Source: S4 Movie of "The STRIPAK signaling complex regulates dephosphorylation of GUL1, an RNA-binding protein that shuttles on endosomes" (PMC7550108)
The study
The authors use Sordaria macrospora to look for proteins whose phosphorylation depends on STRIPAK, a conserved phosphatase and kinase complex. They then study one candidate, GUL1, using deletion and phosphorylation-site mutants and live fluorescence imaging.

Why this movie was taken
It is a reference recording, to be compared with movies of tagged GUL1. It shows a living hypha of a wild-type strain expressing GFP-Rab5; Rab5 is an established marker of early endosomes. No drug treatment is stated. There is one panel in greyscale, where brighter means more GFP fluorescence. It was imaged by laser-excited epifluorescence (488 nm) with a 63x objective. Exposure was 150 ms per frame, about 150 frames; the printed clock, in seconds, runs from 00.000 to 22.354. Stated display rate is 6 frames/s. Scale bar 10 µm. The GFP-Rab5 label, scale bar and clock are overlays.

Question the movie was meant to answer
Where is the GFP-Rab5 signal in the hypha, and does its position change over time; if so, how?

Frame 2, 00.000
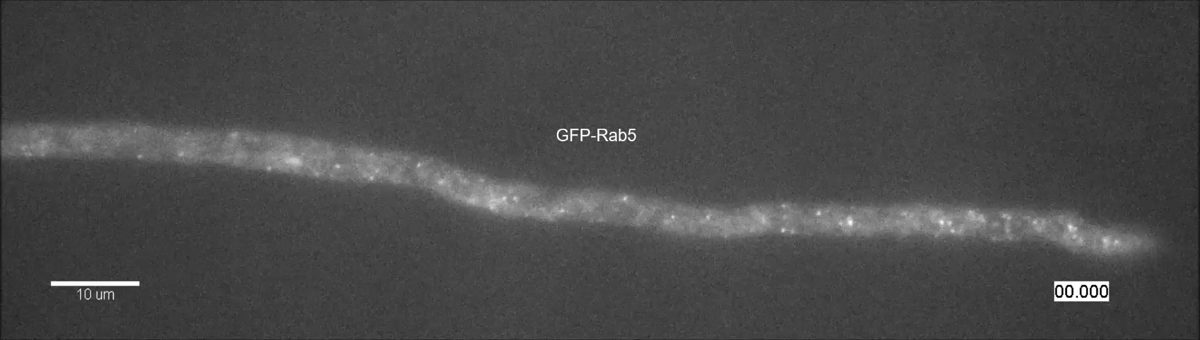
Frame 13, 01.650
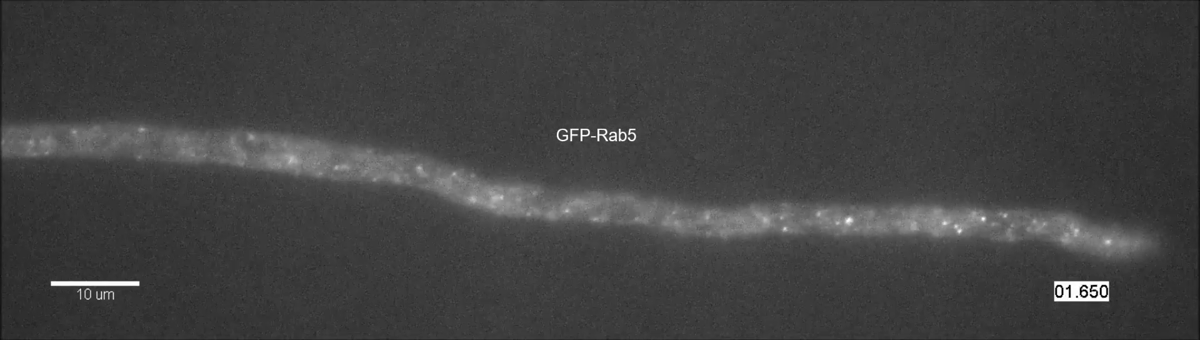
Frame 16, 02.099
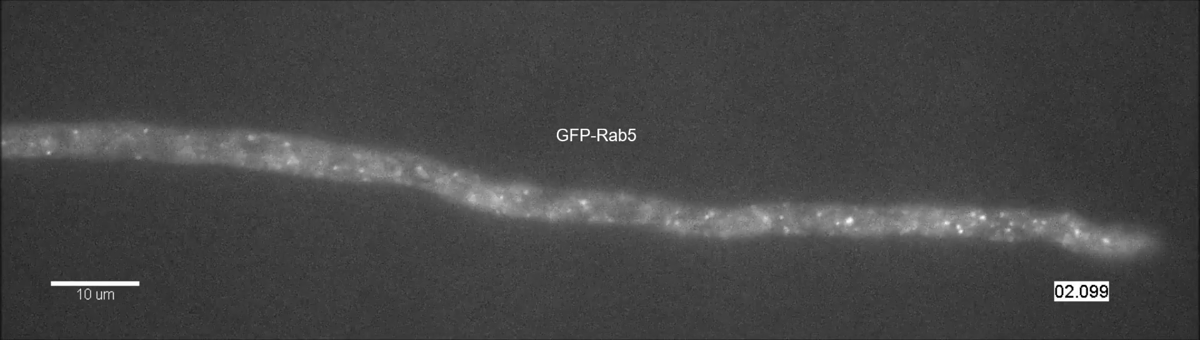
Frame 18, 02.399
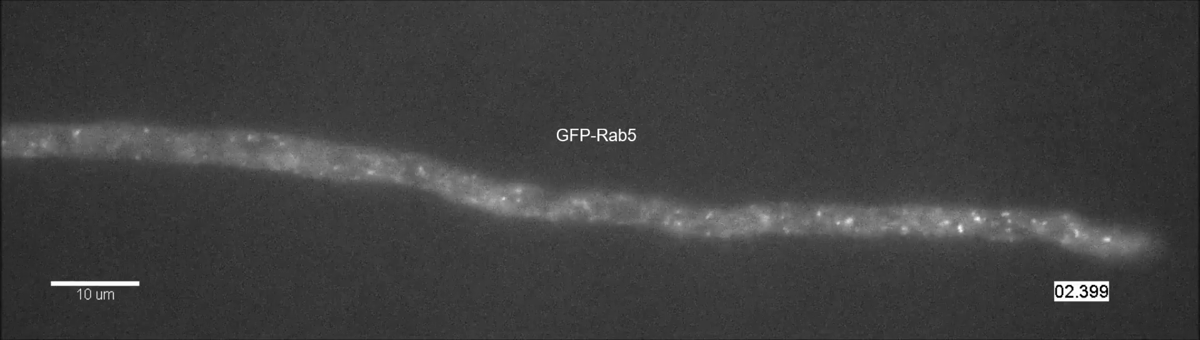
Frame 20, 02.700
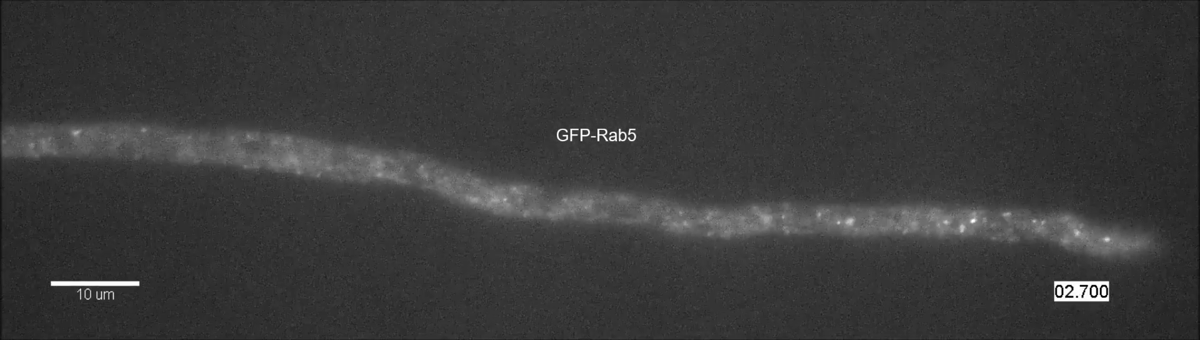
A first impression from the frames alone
A Rab5 body keeps station behind the growing tip and later shifts forward about as far as the apex advances. Seen: one bright punctum is the foremost stable Rab5 signal for about 10 s, within a few tenths of a µm. It blurs and dims at about 11.4-13.5 s, and the signal in its place then sits roughly 0.7-1 µm farther tipward. The apex edge also advances by about 1 µm over the movie, so the distance from foremost body to tip stays similar. Between about 21.3 and 21.6 s it is lost, leaving the foremost clear signal about 3 µm farther back. Inference: this may be a position-controlled endosome site, for example one near the ends of microtubules or behind an endocytic collar, and not a randomly paused endosome. Continuity through the dim phase is not certain, and whole-tip drift could contribute.

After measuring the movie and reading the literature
Slow forward creep shared by most paused endosomes
A Rab5 spot just behind this fungal tip creeps slowly forward, but so do about three quarters of the slow Rab5 spots along the same filament, so the movie gives no sign of an endosome site specially held behind the tip.

Early endosomes in fungal hyphae run along microtubules at micrometres per second and pause between runs. The first reader noticed that the Rab5 body nearest the tip seemed to keep its place behind the growing apex, and asked whether the cell holds an endosome site there.

Two tests cannot be run: no marker shows the wall, microtubules or actin, and no second Rab5 hypha with an advancing tip was available. What follows concerns one hypha.

The body is real. For 13 s one compact spot can be followed about 5-6 µm behind the edge, moving tipward at 0.040 µm/s. But it creeps from the start, does not wait and then shift, and is not in step with the edge, which advances at 0.070 µm/s in the first half and not at all in the second. Other bodies join it; the spot seen after frame 113 may be a different one, and compact to compact the shift is about 0.4 µm. At the end it fades while weak signal appears rearward.

The decisive test is whether other paused endosomes do the same. Of 111 slow tracks along the hypha, 85 move tipward, median 0.036 µm/s; excluding the tip region, 76 of 97, with an interval of 0.027-0.053 that includes the spot. In the other Rab5 hypha, whose apex does not advance, only 16 of 51 move forward; adding an artificial drift to that movie is recovered. So the spot's creep needs no special anchor. Three results limit this. Individual speeds scatter widely (12 of 107 lie at 0.03-0.05). Close to the tip only 6 of 10 go forward. And bodies further back still drift when the edge has stopped (53 of 76, median 0.021).

The cause is untested. In one stretch (x 240-530) contents move while the outline hardly does, 24 of 29 tracks, which favours cytoplasmic flow; in another (x 760-960) outline and contents move alike, which favours movement of the hypha itself. Both may contribute. In the GUL1 movie the edge advances with near-vertical bands, which does not help the flow reading.

The source paper measures only fast, processive motion, and its Rab5 kymographs (Figs 7, 8) show no apex. Slow drift of GFP-Rab5 endosomes toward the apex is already described in growing Trichoderma reesei hyphae, as a sign of cytoplasmic streaming. What is left is a similar drift in one Sordaria hypha. A held site stays possible, without positive support.

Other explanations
1. Stage or whole-hypha movement as the sole cause, about 20%. For: outline shifts forward 2.2±0.2 px overall and 6.0±0.5 px at x 760-960, where it equals the drift of the contents; the estimator recovers injected 4 and 8 px shifts to within 0.5 px. Against: rigid movement should be uniform, but the outline shift runs from 0.5 to 6.5 px, and at x 240-530 contents move without it. The outline is read from cytoplasmic GFP, so it is not a clean wall marker. This rival also refutes a held site.

2. Position-controlled site (microtubule plus ends, dynein loading, endocytic collar), about 5%. For: dynein accumulates at plus ends and endosomes load there; two or more bodies occupy the place; a spot is near 1119 after the loss; the gap to the edge stays within about 0.5 µm. Against: creep no faster than paused bodies further back; spot and edge not in step; in S6 front bodies leave or slide back, 1091 to 1062 px, though S6 bodies drift backwards as a whole and its apex does not advance, so this is weak evidence.

3. Focus or display artefact, about 5%. The dimming is local with neighbours bright; no duplicated frames at the tip; frame 1 is dark. A local change of depth remains possible.

The remainder is drift of undetermined origin.

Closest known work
PMC12069525 (opened; Trichoderma reesei, 2025), nearest: most GFP-Rab5 endosomes in growing hyphae are diffusive "while slowly drifting towards the hyphal apex", used as the readout of tip-ward cytoplasmic streaming. Same marker and the same kind of slow drift; species differs, and I did not find a drift speed in the passages read, so rates are not compared. Left as new: only that similar drift is visible in one Sordaria hypha, with its speed.

PMC4148197 (opened; review): bidirectional early endosomes, dynein loading mainly but not only at plus ends.

PMC4895713 (opened; Ustilago maydis): pole-ward drift of peroxisomes and lipid droplets without microtubule transport, estimated 0.00044 µm/s, some 80-90 times slower; probably a different process.

Not opened (abstracts): PMC12387980, PMC3365027 (Neurospora endocytic collar, actin-patch markers), PMC5693997 (A. oryzae Rab5, apical accumulation in a hok1 disruptant).

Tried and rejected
First kymograph fell on the clock overlay. Background texture persists through the movie (correlation 0.70) but may be camera pattern; not used. Early outline fits in the neck were noisy; replaced by the version with injected shifts. "Foremost peak" by threshold picked faint apical noise in S4 and S6. First S6 track count (30 of 79, median -0.0001) included the static GUL1-DsRed text label; discarded and rerun with the label masked. The S6 edge estimate is noisy because the green apex dims; all three thresholds give no advance. S5 (Rab7): one body moved 1062 to about 1083 px with no edge advance; other marker, not counted. S2 (GUL1): edge 799.4 to 803.7 px, bands near-vertical although the edge advances; no endosomes to track, so it does not support the flow reading. Within S4 the diffuse bands at x 155-305 moved only 0.8 px, against about 6-13 px in the other regions.

